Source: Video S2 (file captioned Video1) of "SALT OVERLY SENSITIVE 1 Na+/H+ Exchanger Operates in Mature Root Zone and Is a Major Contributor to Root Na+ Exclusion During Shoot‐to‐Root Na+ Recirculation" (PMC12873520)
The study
The authors put radioactive tracers on leaves of living Arabidopsis thaliana seedlings and follow them over time, to study how sodium returned from shoot to root is handled and what the Na+/H+ antiporter SOS1 does.

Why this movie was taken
It compares sodium with other elements. Seven-day-old seedlings, apparently all wild type (no genotype is printed), stand side by side with roots on solid medium. A 1 µL drop of tracer was put on one cotyledon. Radiation is converted to light and captured by a CCD camera hourly (15 min in darkness, then 45 min of light). Colour shows signal intensity, apparently from black/blue (low) to white (highest or saturated). Panels: top row 14C, 28Mg, 32P, 35S; middle 42K, 137Cs; bottom 45Ca, 59Fe, 22Na. 42K images are decay-corrected. Printed clocks run from 1 h to 24 h (42K stops at 16 h). The scale bar length is not given for this file.

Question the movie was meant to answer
After application to the leaf, where is each tracer's signal seen over time, and do the elements differ?

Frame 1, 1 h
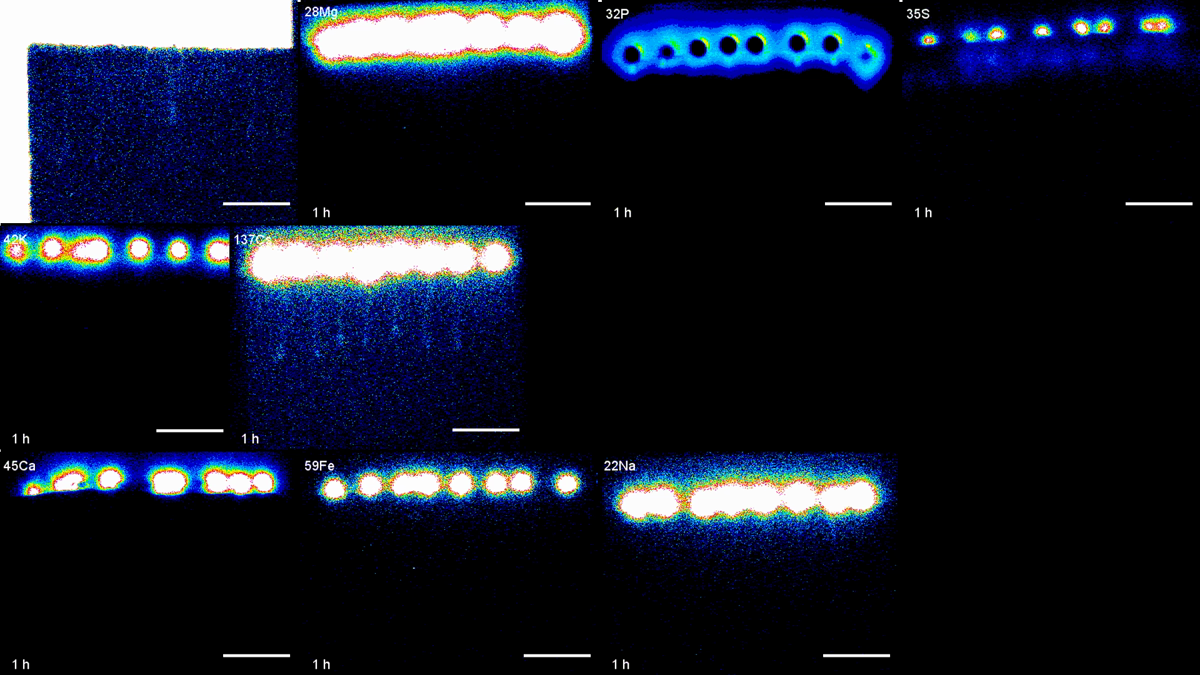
Each seedling is a small source-sink circuit. Cotyledons export sugars and mobile nutrients through the phloem, pressure-driven flow carries them down the hypocotyl and root, and the growing root tip unloads them, while the xylem returns water and ions to the shoot. To leave the drop, a tracer must cross the cuticle, enter living cells and be loaded into sieve tubes. In other plants, K, Mg, P and S usually travel well in phloem, Ca hardly at all, and Fe mainly as chelates. Cs+ partly follows K+ pathways. Sodium can also descend, and SOS1, which exports Na+ from cells, could influence its fate in the root. The movie asks which elements reach the root and where they collect.

At 1 h the tracers are still at the treated cotyledons wherever shoots can be seen, and no root is clearly labelled; in 14C, bright background glow hides the shoots. 137Cs shows seven faint streaks, some brighter at their lower ends, but several fall between the eight drops, so they are more likely residual light than caesium in roots. The single broad, tipless 14C streak and the 35S haze, which follows no root, probably have the same origin. Halos around the drops are probably radiation spread, and the dark 32P centres probably detector overflow or masking; brightness cannot safely be compared between elements.

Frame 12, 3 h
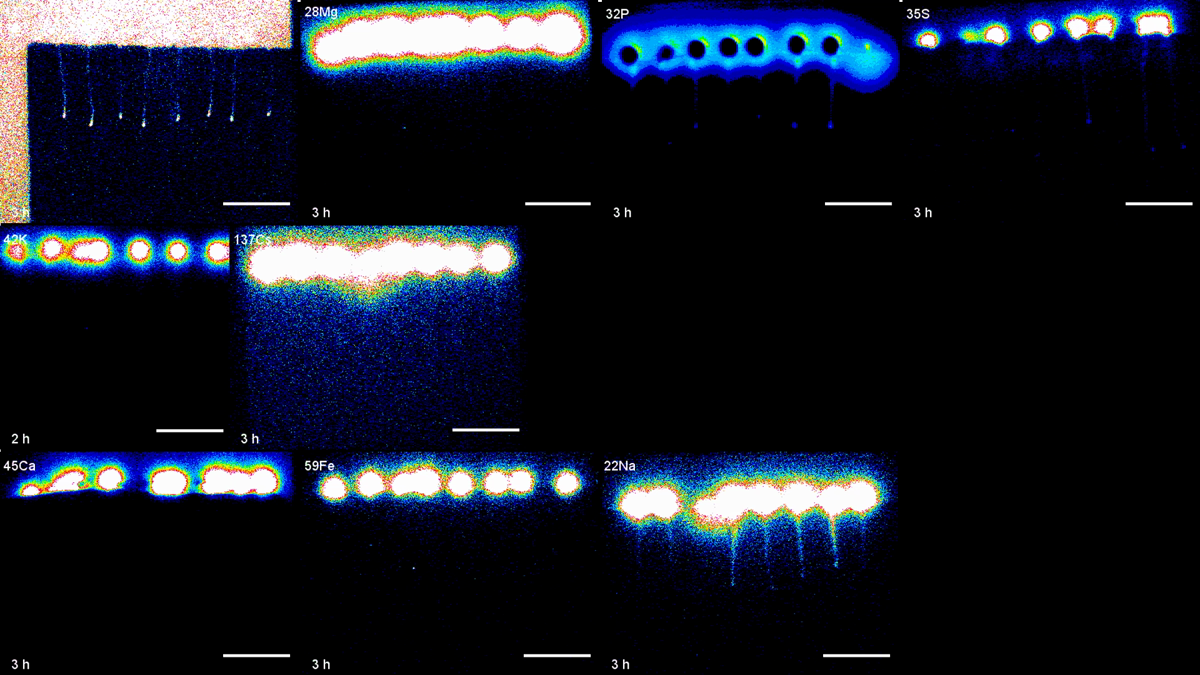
Phloem export is now feeding the root tips, and the elements part ways. All eight 14C seedlings show a bright point at the tip by 2 h, stronger at 3 h, with only a faint trail above. This fits rapid flow along sieve tubes and unloading into the tip's dividing and elongating cells, where carbon is probably used for growth; earlier imaging of Arabidopsis also found 14C products gathering in root tips (PMC6267115). 32P and 35S follow by 3 h in only some plants, also as weak tip points, so phosphorus and sulphur seem to share that sink.

22Na behaves differently: by 2 h several roots carry it as a streak strongest near the shoot and fading downward, with weak tip signal in some. Sodium therefore descends quickly, but probably leaks out or is held along the way; a supply still filling the root could look similar.

Some tracer seems to bypass the plants. One 22Na drop bulges downward and then loses half its saturated area, one 137Cs drop shrinks above a growing wedge of signal, and one 32P drop spreads sideways without labelling a root. These drops probably leak onto the medium, so haze below them need not be root export.

28Mg, 42K (clock 2 h), 45Ca and 59Fe show no clear root signal.

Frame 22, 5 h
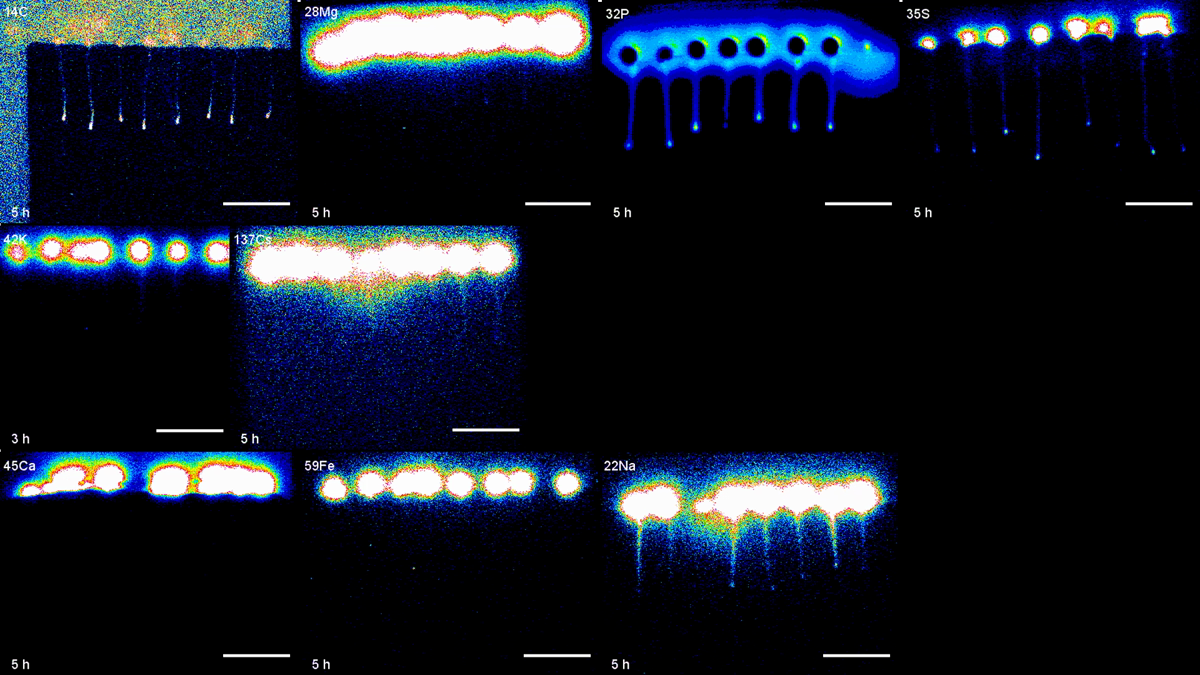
Phosphorus and sulphur export now catches up with carbon, and their root tips become clear sinks. Between 3 and 5 h, 32P goes from weak points in a few plants to seven labelled roots, most ending in a brighter tip. Sulphur tips also strengthen and appear in more seedlings, above fainter trails. Dividing tip cells probably draw phosphorus into nucleic acids and membranes, and sulphur into proteins and glutathione. 32P also marks the whole root axis, either in transit or retained by mature cells. 14C changes little, with tips still dominant.

22Na emerges in a further root, but sodium stays strongest near the shoot, with only weak tip signal. Because this gradient persists, simple filling becomes a less likely explanation; loss or retention along the root fits better, though neither is shown directly.

Potassium now shows a first faint root streak (42K clock 3 h), and caesium faint streaks below some shoots, so both may be starting down the phloem. 28Mg remains doubtful; 45Ca and 59Fe show no clear root signal.

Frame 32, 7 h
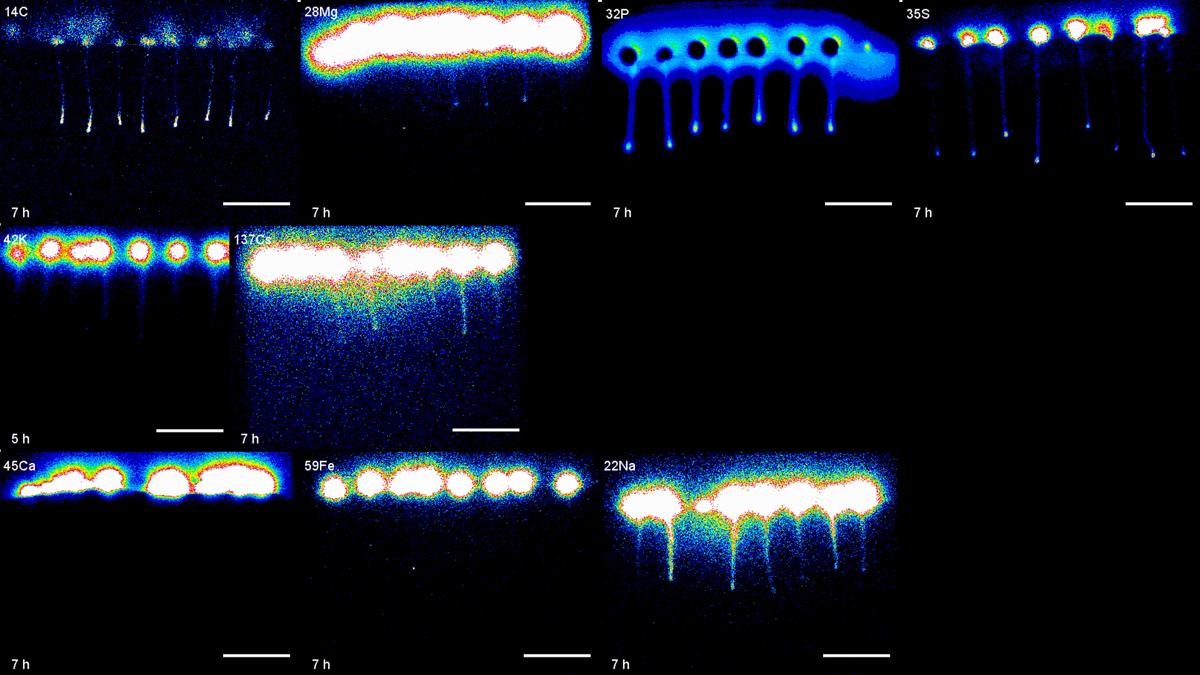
Phloem delivery of the slower cations is now becoming visible. 28Mg, doubtful before, shows weak points at about three root tips, suggesting a small supply to growing cells. 42K spreads from one faint root to several, still fading away from the shoot. 137Cs resolves into two distinct root streaks that brighten hour by hour, so caesium is reaching roots, perhaps partly through potassium pathways.

Sodium is more dynamic than a steady gradient. The 22Na root that lit up by 5 h dims as its neighbour brightens strongly along its length, while another root holds a steady streak near its shoot. The long half-life of 22Na rules out decay, so in the dimming root clearance, by efflux or xylem return, probably outpaces arrival; reduced supply could contribute. SOS1's part is untested here.

14C tip points have lengthened slightly and moved down, as expected if growing cells retain carbon while the tip advances. As the background glow fades, the 14C shoots become visible, about as bright as the tips; in the other panels the drops far outshine the roots. Much exported carbon may therefore already lie in the tips, though weak 14C radiation escapes poorly from thicker shoots. A further 32P tip strengthens, and sulphur stays tip-focused. 45Ca and 59Fe still show no clear root signal.

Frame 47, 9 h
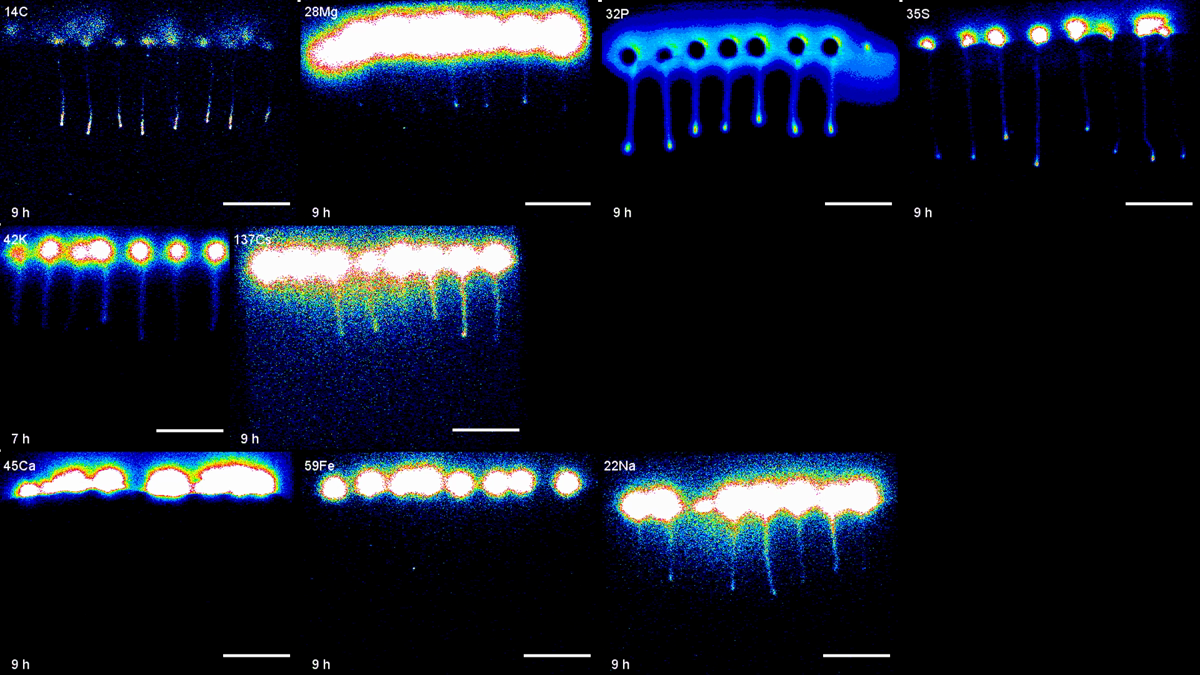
Potassium and caesium are now accumulating in the roots, while sodium passes through. 42K (clock 5 to 7 h) strengthens hour by hour and extends farther down most roots, one now with a brighter end. 137Cs goes from two distinct roots to about five, its strongest also brightest at the end. This parallel suggests that phloem carries both and that root cells retain them, probably with partly shared K+ transporters, though similar timing does not prove shared proteins.

Sodium contrasts with them: the two roots most strongly labelled at 7 h dim within two hours, while a neighbour brightens down to its lower end. Repeated, unsynchronised rises and falls favour a transient sodium load in each root, cleared by efflux to the medium or xylem return as phloem supply wanes. The movie does not separate these routes or show SOS1's role.

28Mg tip points strengthen modestly, and several 32P tips become stronger sinks. 14C and 35S remain tip-focused; 45Ca and 59Fe still show no clear root signal.

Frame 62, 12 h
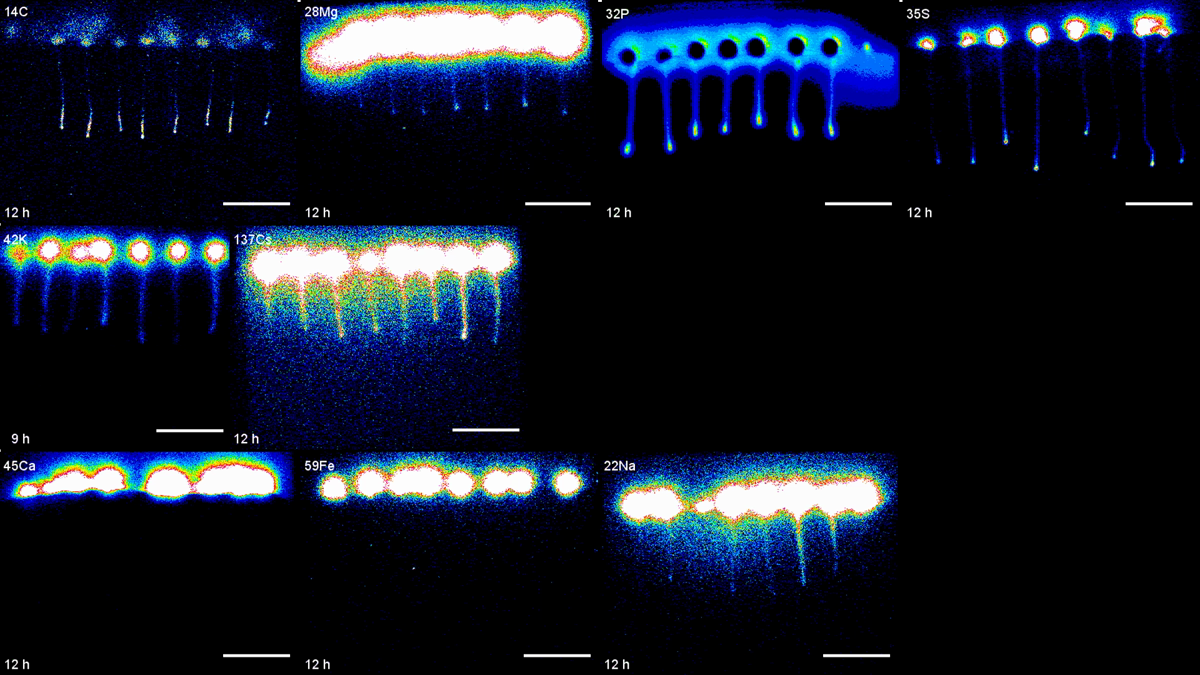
Every plant's phloem now appears to be supplying its root with caesium, and root cells keep accumulating it. 137Cs goes from about five labelled roots to all eight, the late ones appearing only by 11 to 12 h, and the strongest tip reaches the top of the display range. 42K (clock 7 to 9 h) also strengthens along most roots. Neither cation shows clear loss, so retention beside the phloem path remains the likeliest reading.

Sodium keeps turning over. The root that was brightening at 9 h has faded by 12 h, while its neighbour, faint at 11 h, lights up along its length within an hour. Such a sudden pulse suggests abrupt release from that shoot, followed elsewhere by clearance. A haze among the 22Na roots is centred below the drop that shrank in the first hours and stays weak around roots at the far end of the row, so it is probably largely tracer leaked from that drop; scatter and sodium exported by roots could add to it.

Magnesium reaches more growing tips, with weak 28Mg points now at seven. 14C and 35S tips shift slightly downward, consistent with continued root growth. 45Ca and 59Fe still show no clear root signal.

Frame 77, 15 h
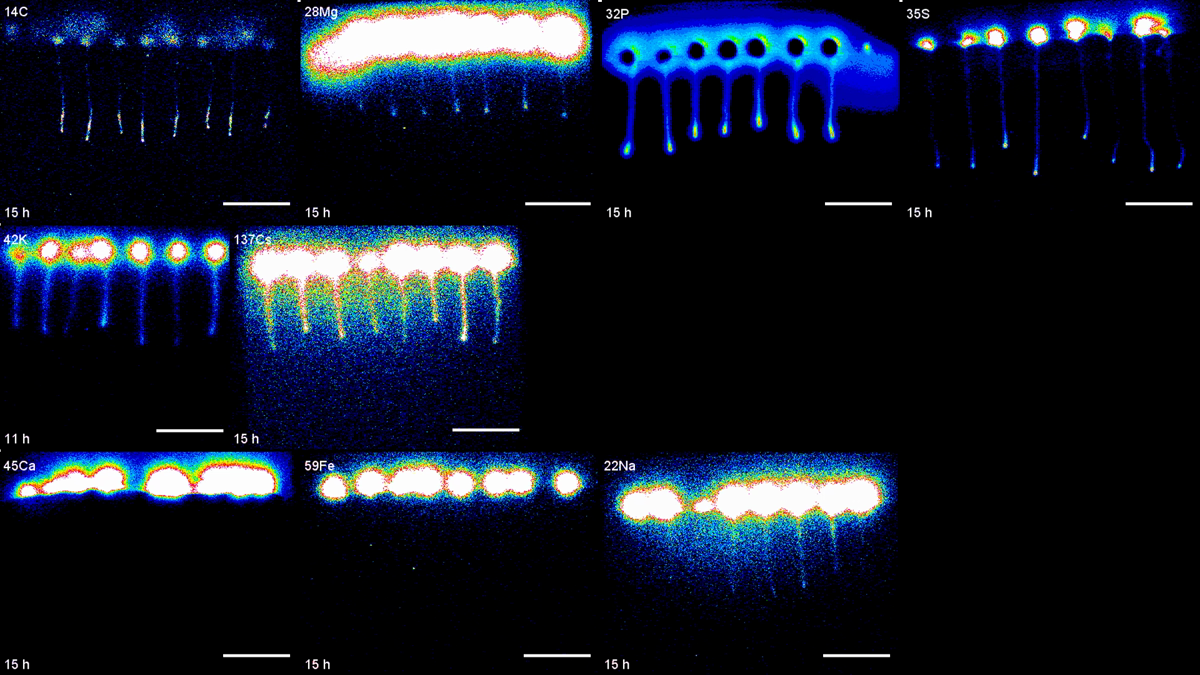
Sodium is clearing from the most strongly labelled root, and the loss does not look uniform. The 22Na root that lit up by 12 h is still bright at 13 h, then dims over the next two hours, leaving a weak spot near its lower end. This suggests that the shoot's supply fell while the remaining sodium moved tipward or left the mature root faster than the tip. Efflux to the medium and xylem return both remain possible, and SOS1's role is still untested.

Caesium shows no such loss: a late-labelled 137Cs root now carries signal along its whole length, and other roots hold or strengthen theirs. 42K (clock 9 to 11 h) also increases modestly, with one end brighter, supporting continued import and retention.

Magnesium continues to arrive at growing cells: all seven labelled 28Mg tips strengthen, most modestly, and their points move slightly farther from the shoot.

The lower ends of 14C and 35S labelling advance slightly, and the 14C segments lengthen, as expected if tips keep growing while their new cells retain carbon. 32P changes little; 45Ca and 59Fe still show no clear root signal.

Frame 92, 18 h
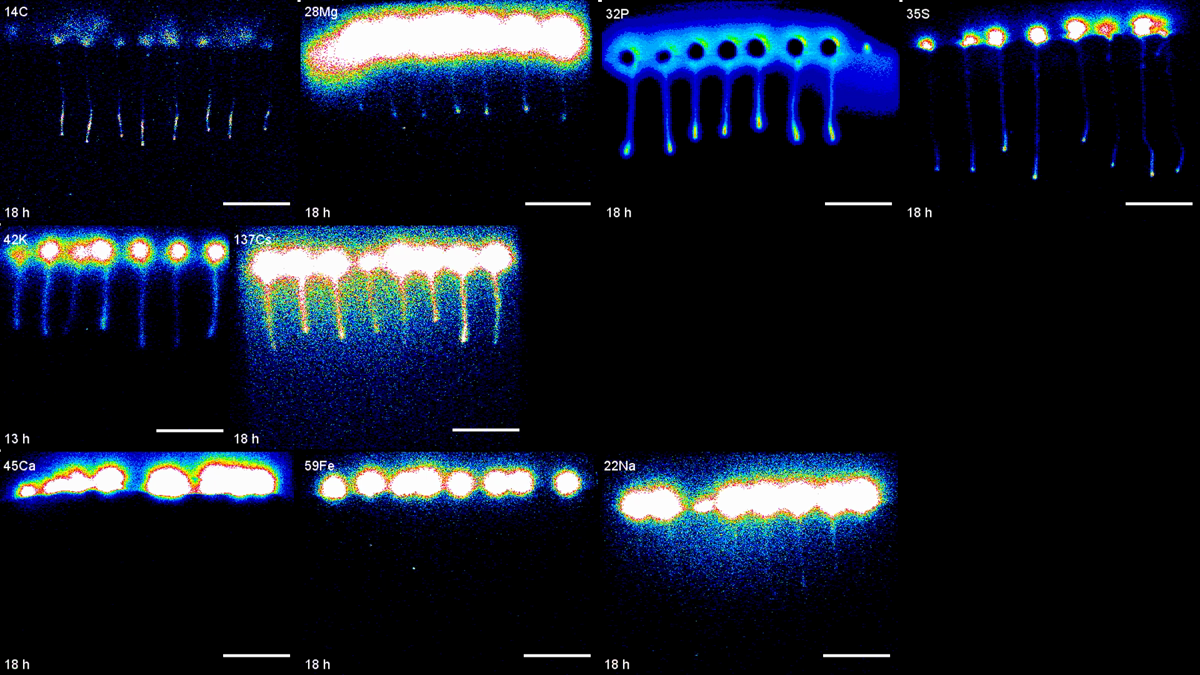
Sodium keeps leaving the roots while caesium stays, so the two ions now contrast most sharply. Between 15 and 18 h the remaining 22Na streaks fade in most roots; one keeps only a short stretch near its shoot, and another a faint trace toward its lower end. No new root lights up, so phloem delivery has probably fallen below clearance.

The diffuse 22Na signal remains but does not trace where the sodium went. It is strongest below the drop that shrank early and weak at the far end of the row, even beside a root that was among the brightest at 2 h. Leakage from that drop followed by diffusion through the medium explains this better than root efflux, although some exported sodium could be mixed in. 137Cs has a similar haze without obvious root loss.

Caesium holds along its roots, and 42K (clock 11 to 13 h) holds too, consistent with retention. 28Mg tips hold, with hourly flicker. 14C and 35S tips creep downward with growth; 32P changes little, and 45Ca and 59Fe still show no clear root signal.

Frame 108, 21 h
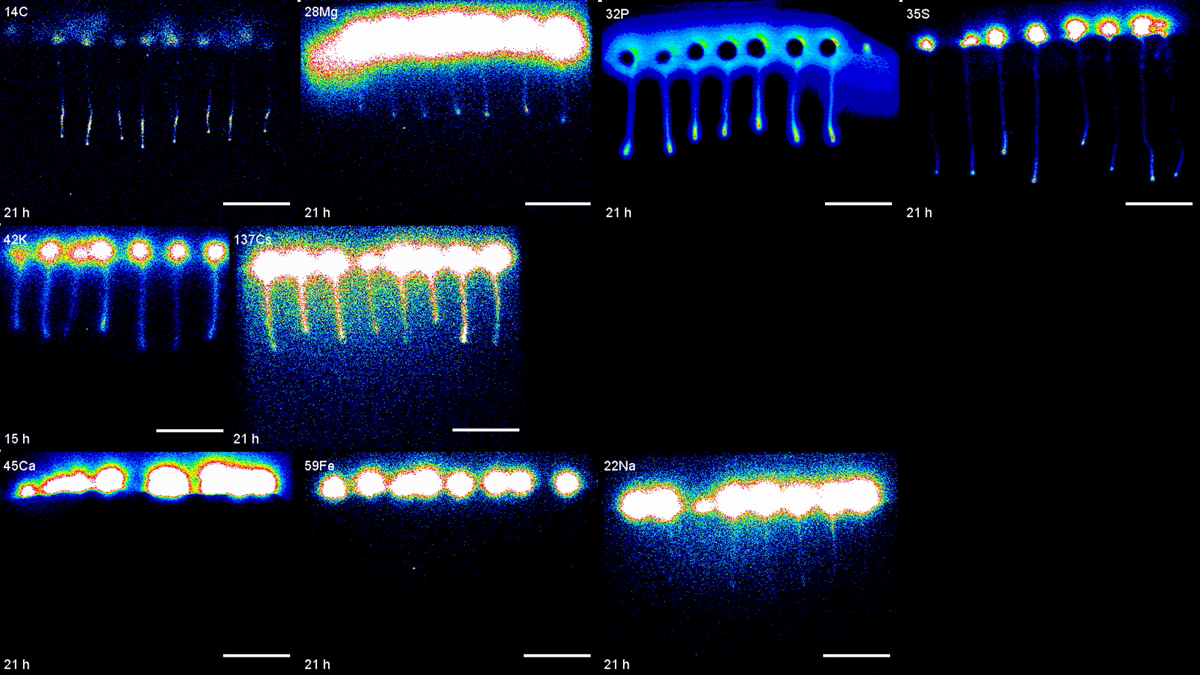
The seedlings are now near a balance between slow phloem supply and retention, and most tracers change little. Caesium has levelled off: summed over the eight roots, 137Cs signal stays flat, individual roots only fluctuate, and none clearly loses it. 42K also holds (clock 13 to 15 h) after decay correction. With import apparently low, the lack of loss is the stronger sign that both ions are probably kept inside root cells.

Sodium stays low. The last 22Na streak near a shoot weakens slightly at most, while another root shows a faint trace barely above the haze. Some export may therefore continue, with clearance preventing build-up, but the route and SOS1's part remain unresolved.

35S tips move slightly farther from the shoot as roots grow. In several 14C roots the strongest segment stays put above a small leading tip point, suggesting that carbon built into earlier cells remains as the tip grows on. 28Mg tips hold amid flicker, 32P is steady, and 45Ca and 59Fe still show no clear root signal.

